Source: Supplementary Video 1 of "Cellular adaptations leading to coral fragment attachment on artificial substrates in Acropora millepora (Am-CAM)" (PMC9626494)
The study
The authors place fragments of the reef-building coral Acropora millepora against ceramic plugs or glass slides in aquaria, and follow tissue, cells and skeleton at the contact with time-lapse light microscopy, confocal autofluorescence and electron microscopy.

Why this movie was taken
The text does not cite it individually. Its labels ("Wound cleaning/healing", "Closer look at the mucus") suggest it covers the early period after contact, when abrasion has wounded the tissue. It appears to be an edited compilation with titled sections. The opening is a light-microscope view of a living coral branch; the last frame is a green fluorescence image with a scale bar (hard to read, possibly 100 µm). The corals carry no transgenic marker; in the paper's confocal work, green is natural autofluorescence (500-550 nm), though the settings for this image are not stated. Time-lapse images were generally taken every 2 min and played at 15 frames per second, but no clock is visible in the frames supplied and clip times are unknown.

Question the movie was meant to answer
What do the coral's tissues do at and around wounds and contact sites, and what does the mucus there look like?

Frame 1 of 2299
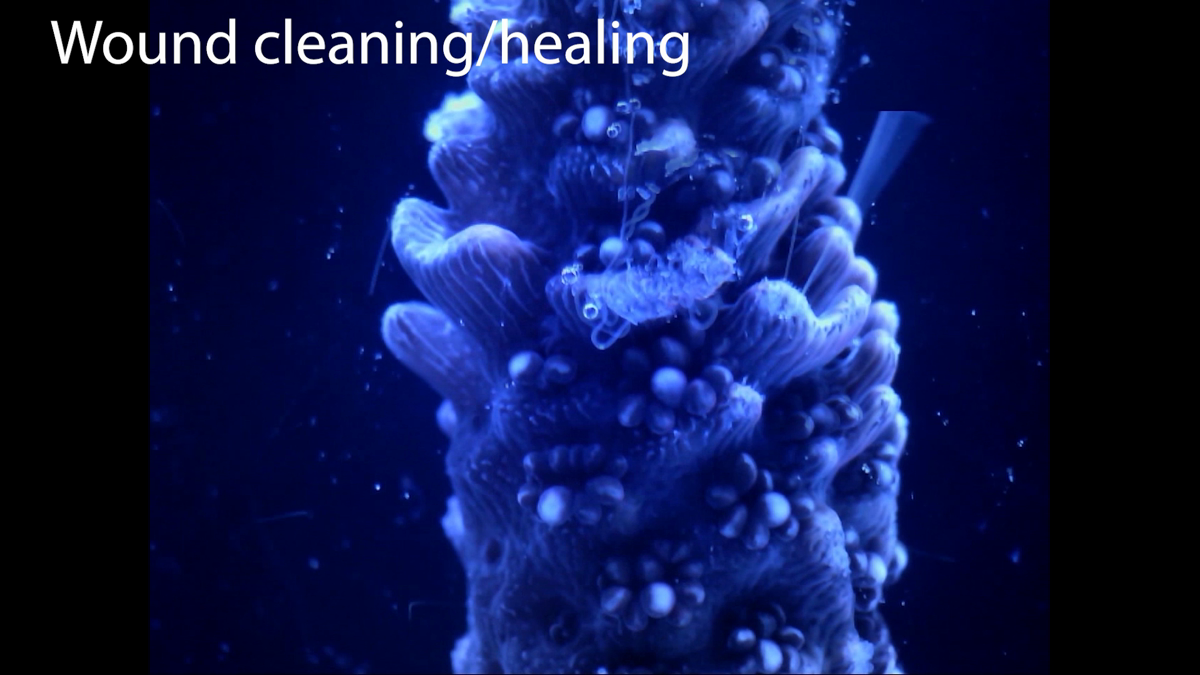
The animal here is a branch of *Acropora millepora*, a colony of polyps joined by a thin living sheet, the coenosarc, over the calcium carbonate skeleton it secretes. Each polyp sits in a cup-like corallite, and the lips of these cups project from the branch. In corals generally, the outer epithelium secretes mucus and its cilia carry trapped particles away, while the inner layer houses symbiotic algae and lines a gut cavity that connects the polyps. Mesenterial filaments, gut-derived cords rich in digestive and stinging cells, can be pushed out through the mouth or torn tissue. The movie asks how these parts clear and reseal damage.

The colony is already wounded but otherwise active. One corallite lip midway along the branch has lost its smooth, striped covering and looks ragged, probably abraded tissue and exposed skeleton; neighbouring tips look rough too. Pale loops curl from its lower edge, most likely extruded mesenterial filaments, though coiled mucus could look similar. Fine strands carrying debris and bubbles rise from the area, consistent with mucus binding waste. Nearby polyps keep their tentacles out, often with one enlarged, as is typical of *Acropora*, so the disturbance has not made the whole colony withdraw. A single frame cannot show whether cleaning or closure has begun.

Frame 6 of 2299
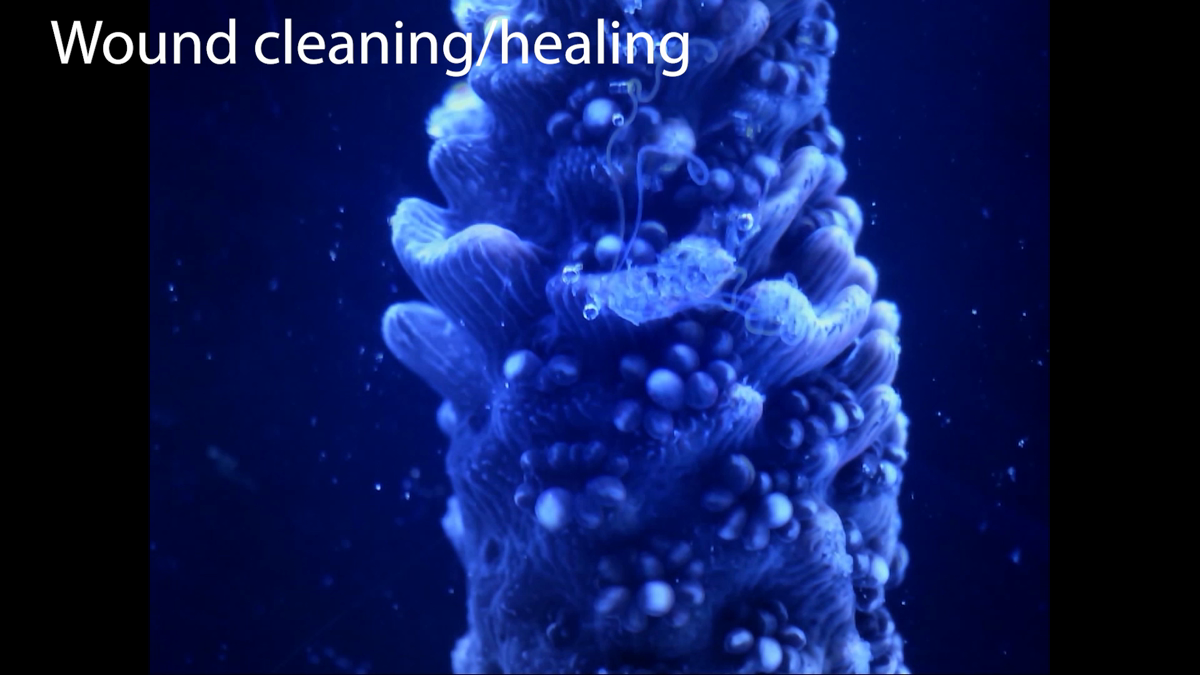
The wounded corallite is now deploying long, mobile cords over itself and its neighbours. The loops that hung below its ragged lip have gone. Smooth cords instead rise from it, one ending in a loop near the rounded tip above, while others cross to the adjacent corallite and coil over its rough, probably abraded, tip. Their even thickness and the way they reach out and re-loop strengthen the case for mesenterial filaments over passive mucus, although water flow could shift them too. In other corals, cilia help move such filaments, and their gland cells release digestive enzymes, so these are probably working on damaged tissue and debris.

The ragged flap on the tip above has largely cleared, leaving a smoother surface; filaments, mucus or currents could each have removed it. Several polyps on the far flank spread their tentacles further, suggesting recovery from disturbance. The wound itself keeps its rough surface, so this is cleaning at most, with no visible closure yet.

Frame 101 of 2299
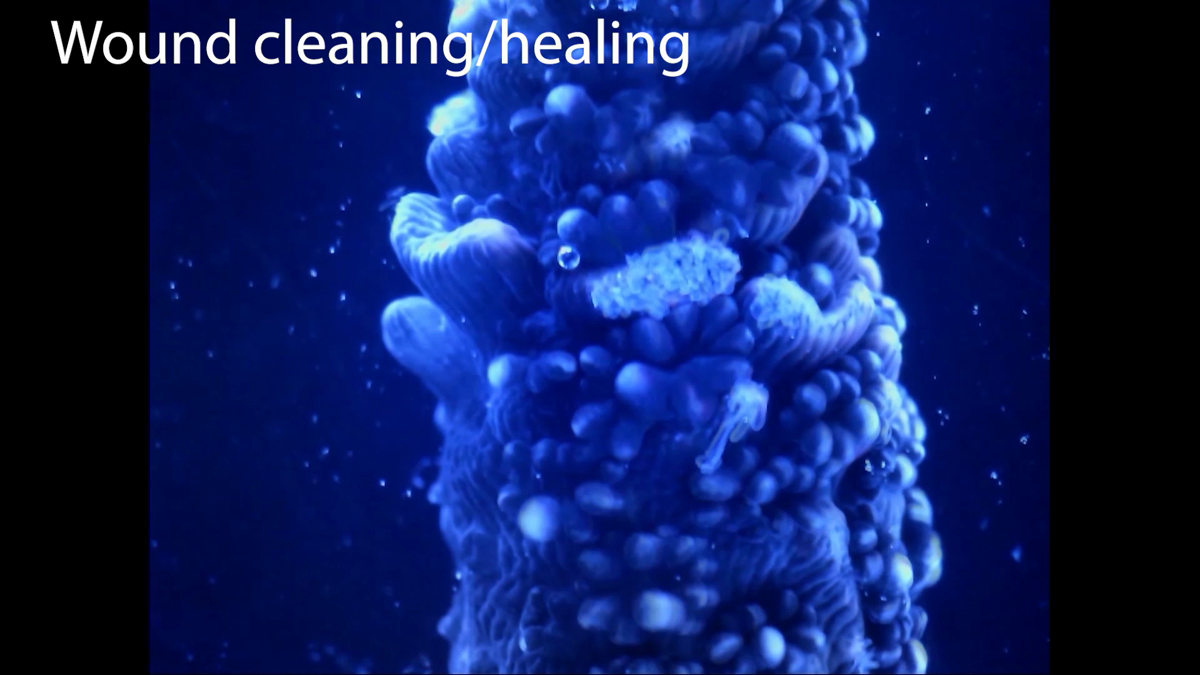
The coral runs a bout of filament activity over its wounds, then draws in the far-reaching cords while a dense mat stays on the damage. Cords first multiply on the large wound and the adjacent abraded tip, reaching into neighbouring polyps. They then pack down until coils seem to cover the large wound's whole surface. A smaller rough tip below starts later and still carries a hanging bundle. This staggered, wound-centred extension and retreat strongly favours living mesenterial filaments over drifting mucus. They seem to emerge at the damaged surfaces, perhaps through torn tissue connected to the gut cavity.

The large wound ends crisp and granular, but this texture probably comes mainly from packed coils rather than bare skeleton. Its pattern keeps rearranging while an intact striped lip nearby holds still, and it changes more slowly near the end, as if the mat were settling. Loose fragments appear nearby during the bout, so the filaments are probably digesting or loosening dead tissue beneath; with the surface hidden, neither exposed skeleton nor closure can be judged. Meanwhile, polyps across the branch expand and swell their tentacles, so the response remains local; recovery from handling or a daily rhythm could explain the expansion.

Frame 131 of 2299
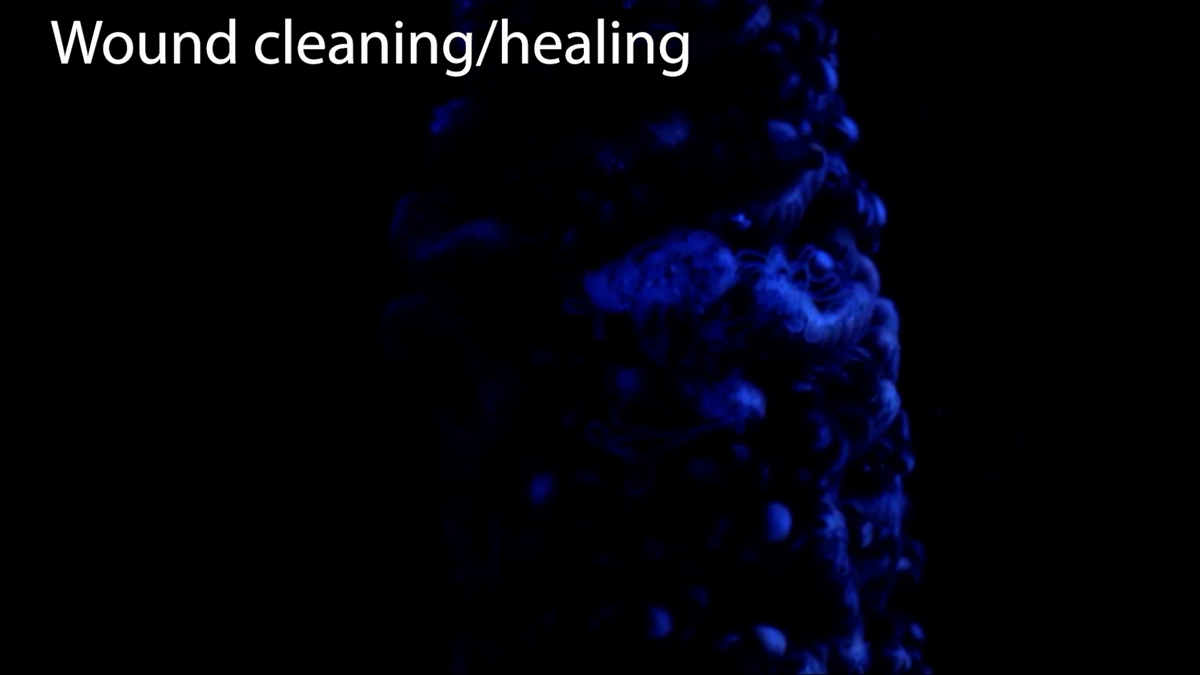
The wounds launch a second, wider bout of filament activity, so the earlier retreat was a pause rather than the end of cleaning. Loops first sprout from one end of the large wound as the light begins to fall, then cords spread from all three damaged tips, reaching over healthy neighbours and repeatedly changing course. Much of this supply was probably already lying in the mat, because the wound's granular surface breaks up into loops within a few frames. Repeated sweeps probably digest remnants or microbes at the surface. A bubble beside the wound is lifted on a strand and then disappears; buoyancy pulling on mucus or a filament could explain this.

Under whiter light, the wound is pale against brown coenosarc, whose colour comes largely from symbiotic algae. Lost algae-bearing tissue could make it pale, but the coils lying over it are pale too, so the tissue beneath cannot be judged.

Tentacles on the near face contract strongly as the light changes, then partly re-expand while the filaments stay active. Light is a plausible trigger for both the contraction and the new bout, but handling or an edit cannot be excluded. In the final dim light, cords still bridge the two upper wounds, while most tentacles are too dark to judge.

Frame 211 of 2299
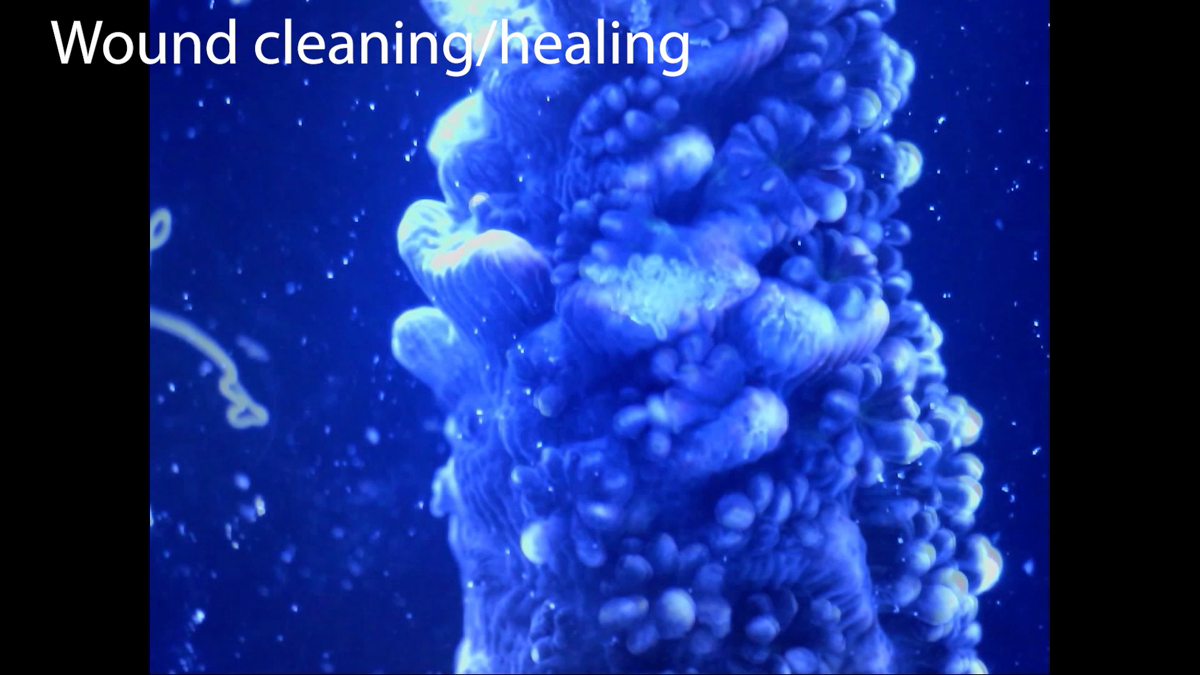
The colony ends its second far-reaching bout and resurfaces its two smaller wounds, while filaments stay coiled on the large one. Early in the dim period, the cords bridging the two upper wounds dwindle and are gone. They were probably drawn back into the gut cavity, although thin filaments could go undetected in this light.

When bright light returns, probably after an edit, the two smaller damaged tips, ragged and strung with cords before the dim period, are rounded and continuous, with striped tissue up the flanks of the upper one. Coenosarc has probably spread over them, a quick repair for shallow abrasions, but the spreading itself is not seen, and slight roughness remains at their ends. The large wound instead carries a pale patch of tightly looped cords within a smoother lip, so cleaning continues there and its closure cannot be judged. A separate cord lies in the water beside the branch, so filaments are also out elsewhere.

Surrounding tentacles are plump and widely spread, as expected when polyps inflate with gut-cavity fluid. Because they shift position through the dim period too, these polyps were probably active throughout rather than withdrawn.

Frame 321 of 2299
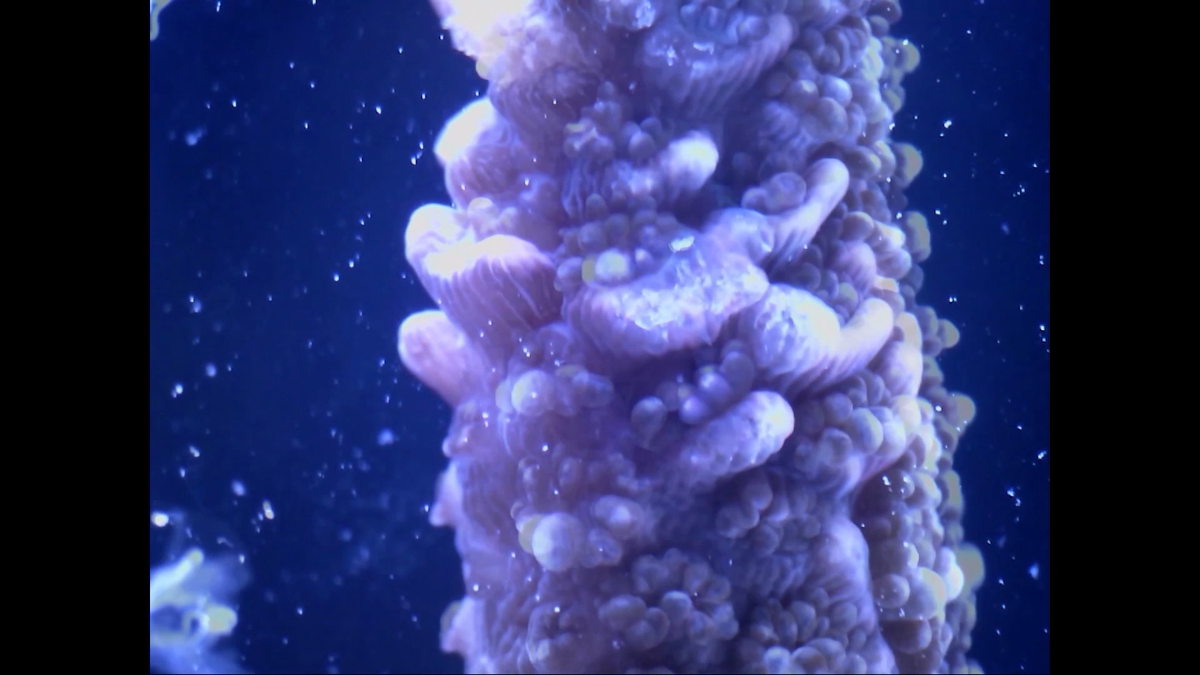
The coral draws most of its remaining filaments off the large wound, which uncovers its bare centre. Curled cords lie on it early on, then thin out to reveal a pale, faceted patch inside a smooth, striped rim. Once uncovered, the facets keep the same pattern, as skeleton would and a mat of moving cords would not, so the wound is still open. A small looped bundle also appears beside the lowest damaged tip, lengthens, re-coils and is gone before the light brightens. This looks like brief local cleaning, probably by filaments from the neighbouring polyp's mouth or a small tissue gap.

The large lip's lower rim is rounded and continuous under brighter light, which fits coenosarc covering its edge, but that tissue may have been hidden beneath the cords earlier, so no advance can be claimed.

Polyps first spread widely, then shorten their tentacles into compact clusters. Some shorten before the strongest brightening, so light alone may not explain it; a daily rhythm or disturbance could contribute.

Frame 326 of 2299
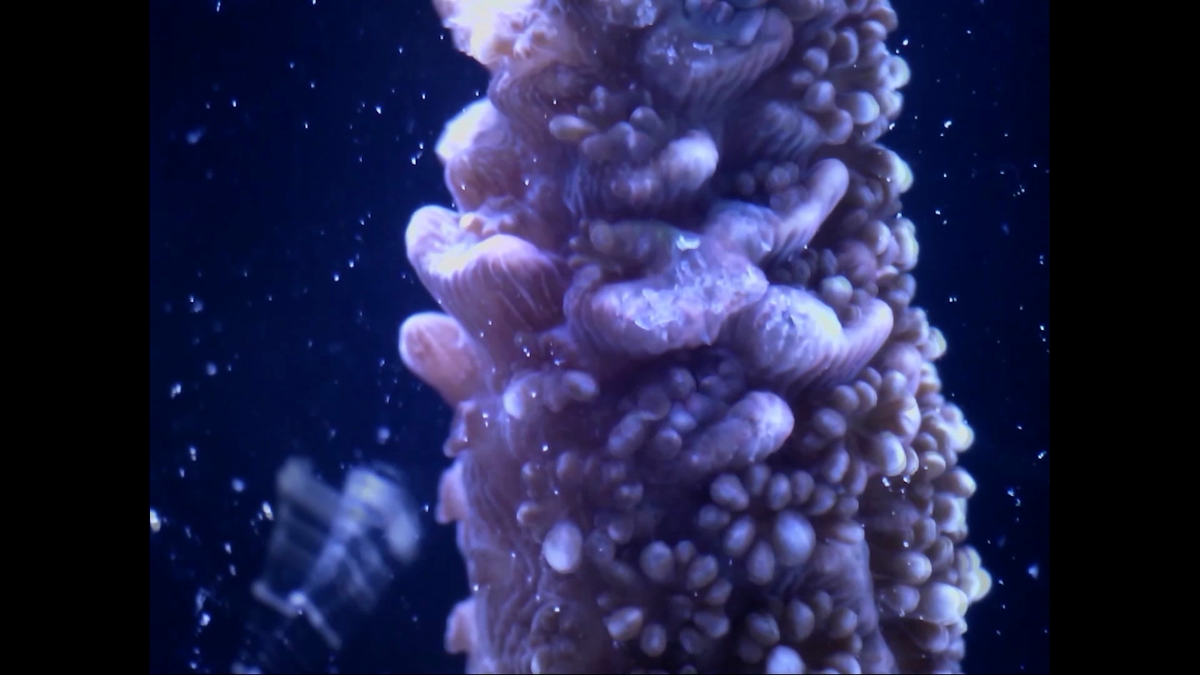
The polyps readjust their tentacles unevenly while the wound stays open and free of obvious filaments. On the lower face, crowded clusters open into rings of separate, short tentacles, some with one enlarged. Beside the large wound, polyps instead draw in their swollen tentacles. Muscle contraction and redistribution of gut-cavity fluid probably drive both changes. The light shifts too and may be a trigger, but the mixed response argues against one uniform reflex.

The large lip keeps its smooth lower rim around a pale centre, now sharply faceted. This fits bare skeleton exposed once filaments and loose tissue have gone, although clearer lighting may account for the sharper texture. The rim has not visibly advanced.

A translucent, branched body also moves through the water beside the branch. It could be a small animal or a mucus clump, and nothing visible connects it to the wound.

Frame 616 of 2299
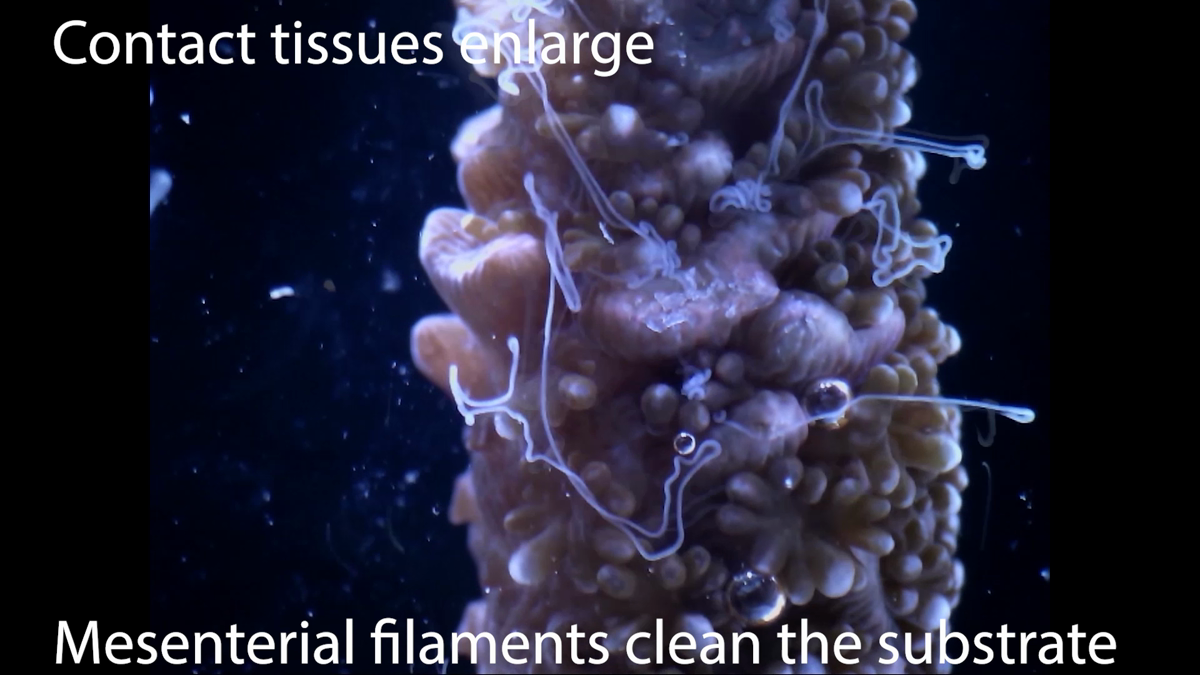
The coral launches its widest filament bout so far, now reaching well beyond the wounds. Cords first appear beside the branch from outside the view, spread into a looping network, then largely clear from that space. Others emerge among intact-looking polyps, cross the edges of the large wound and reach past the opposite flank. The on-screen title says they clean the substrate; enzymes from the filaments probably digest biofilm or debris on a surface there, preparing it for attachment, although neither the surface nor the cleaning itself is visible. Dim duplicates beside some cords could be reflections or blended frames, so they do not locate that surface.

This widespread activity is not confined to the damaged tissue, and the translucent body seen earlier was probably an out-of-focus filament bundle.

Many polyps keep their tentacles spread during the bout, so filament release does not require general withdrawal. Bubbles collect on the branch, possibly oxygen from algal photosynthesis or trapped air. The large wound keeps the same faceted pattern and extent throughout, which fits bare skeleton with no detectable closure. A second title says that contact tissues enlarge, but no clear enlargement can be resolved here.

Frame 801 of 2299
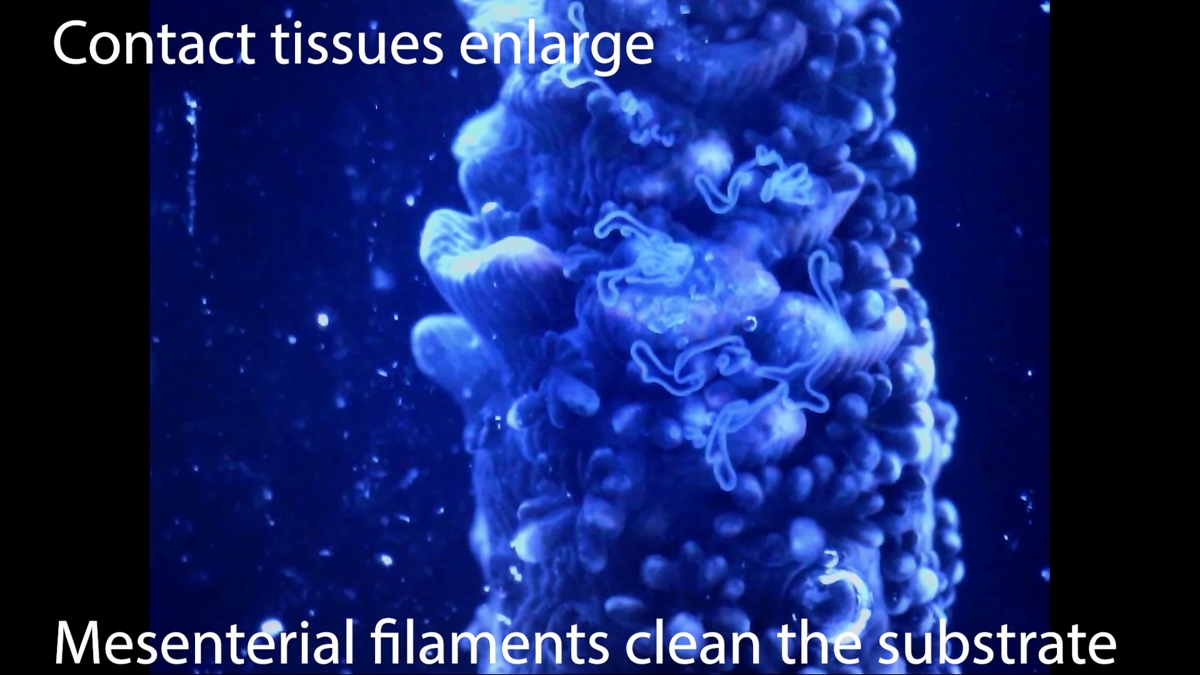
The coral sustains this filament bout but gradually pulls it back from the surroundings toward the wounds. Cords first reach well past the branch and its far flank. Later they coil mostly over the large wound and neighbouring corallites, wrapping and then partly uncovering the lip below it. Their constant re-looping, with no single settled position, fits repeated sweeps, probably driven by cilia and contractile tissue. Activity continues through the change to dim, blue-rich light, so neither lighting condition appears necessary for it.

A particulate streak appears beside the branch after a filament has been nearby, then stays in place. It could be mucus or residue stuck to a glass surface, but its origin is not visible. Several polyps on the lower face shorten their tentacles before the dim phase, so dimming cannot have started that contraction.

When the filaments part, the large wound still shows its pale, faceted surface. Neither closure nor clear enlargement of the contact tissue can be seen.

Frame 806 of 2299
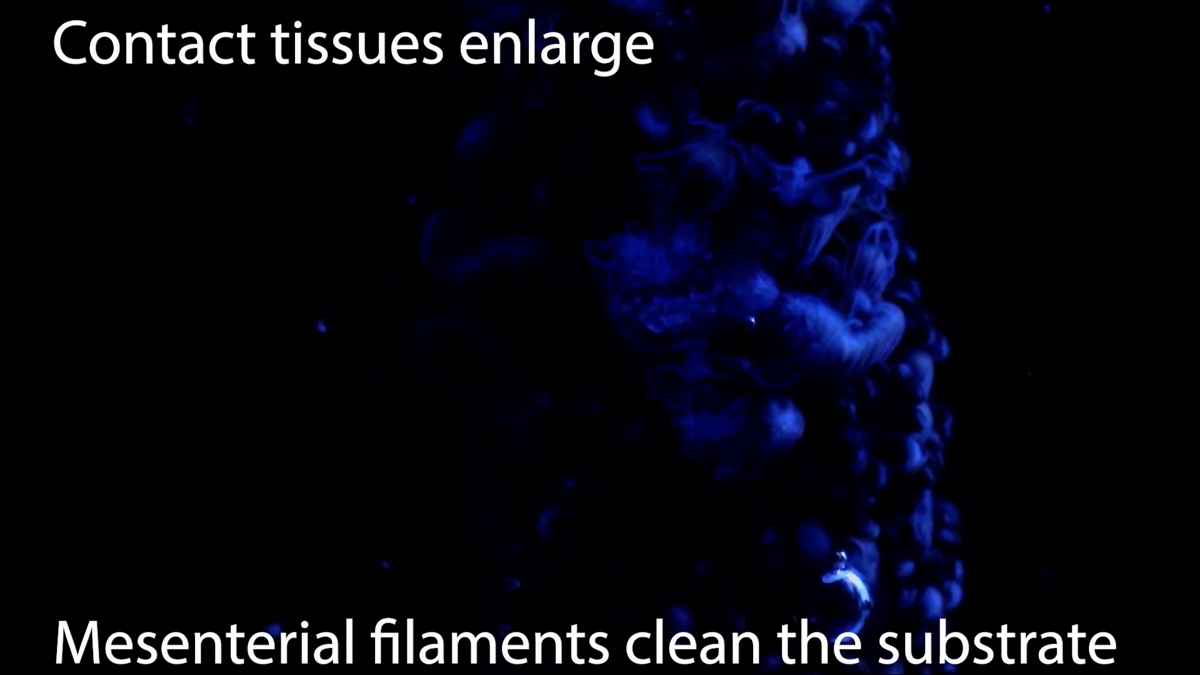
The coral keeps its filaments out and moving as the light falls almost to darkness, so their extension does not depend on bright light over this short interval. Above the large wound, cords that were coiled in small loops now fan out from a dense cluster, one of them reaching toward the far flank. Long loops also hang around the lip there. Along the wound's upper edge, the cords pack into a broader, finer mesh, while faint loops persist below it. This quick rearrangement fits continued sweeping by cilia and contractile tissue, probably still digesting surface residue, though water movement could shift loose loops.

The fading most likely marks the tank lights going down for the night. Rounded tentacle tips remain visible along the far flank, so those polyps have not fully withdrawn. A granular, faceted patch can still be made out on the large wound below the mesh, so it has not closed. The rest of the branch is too dark to judge retraction or enlargement of contact tissue.

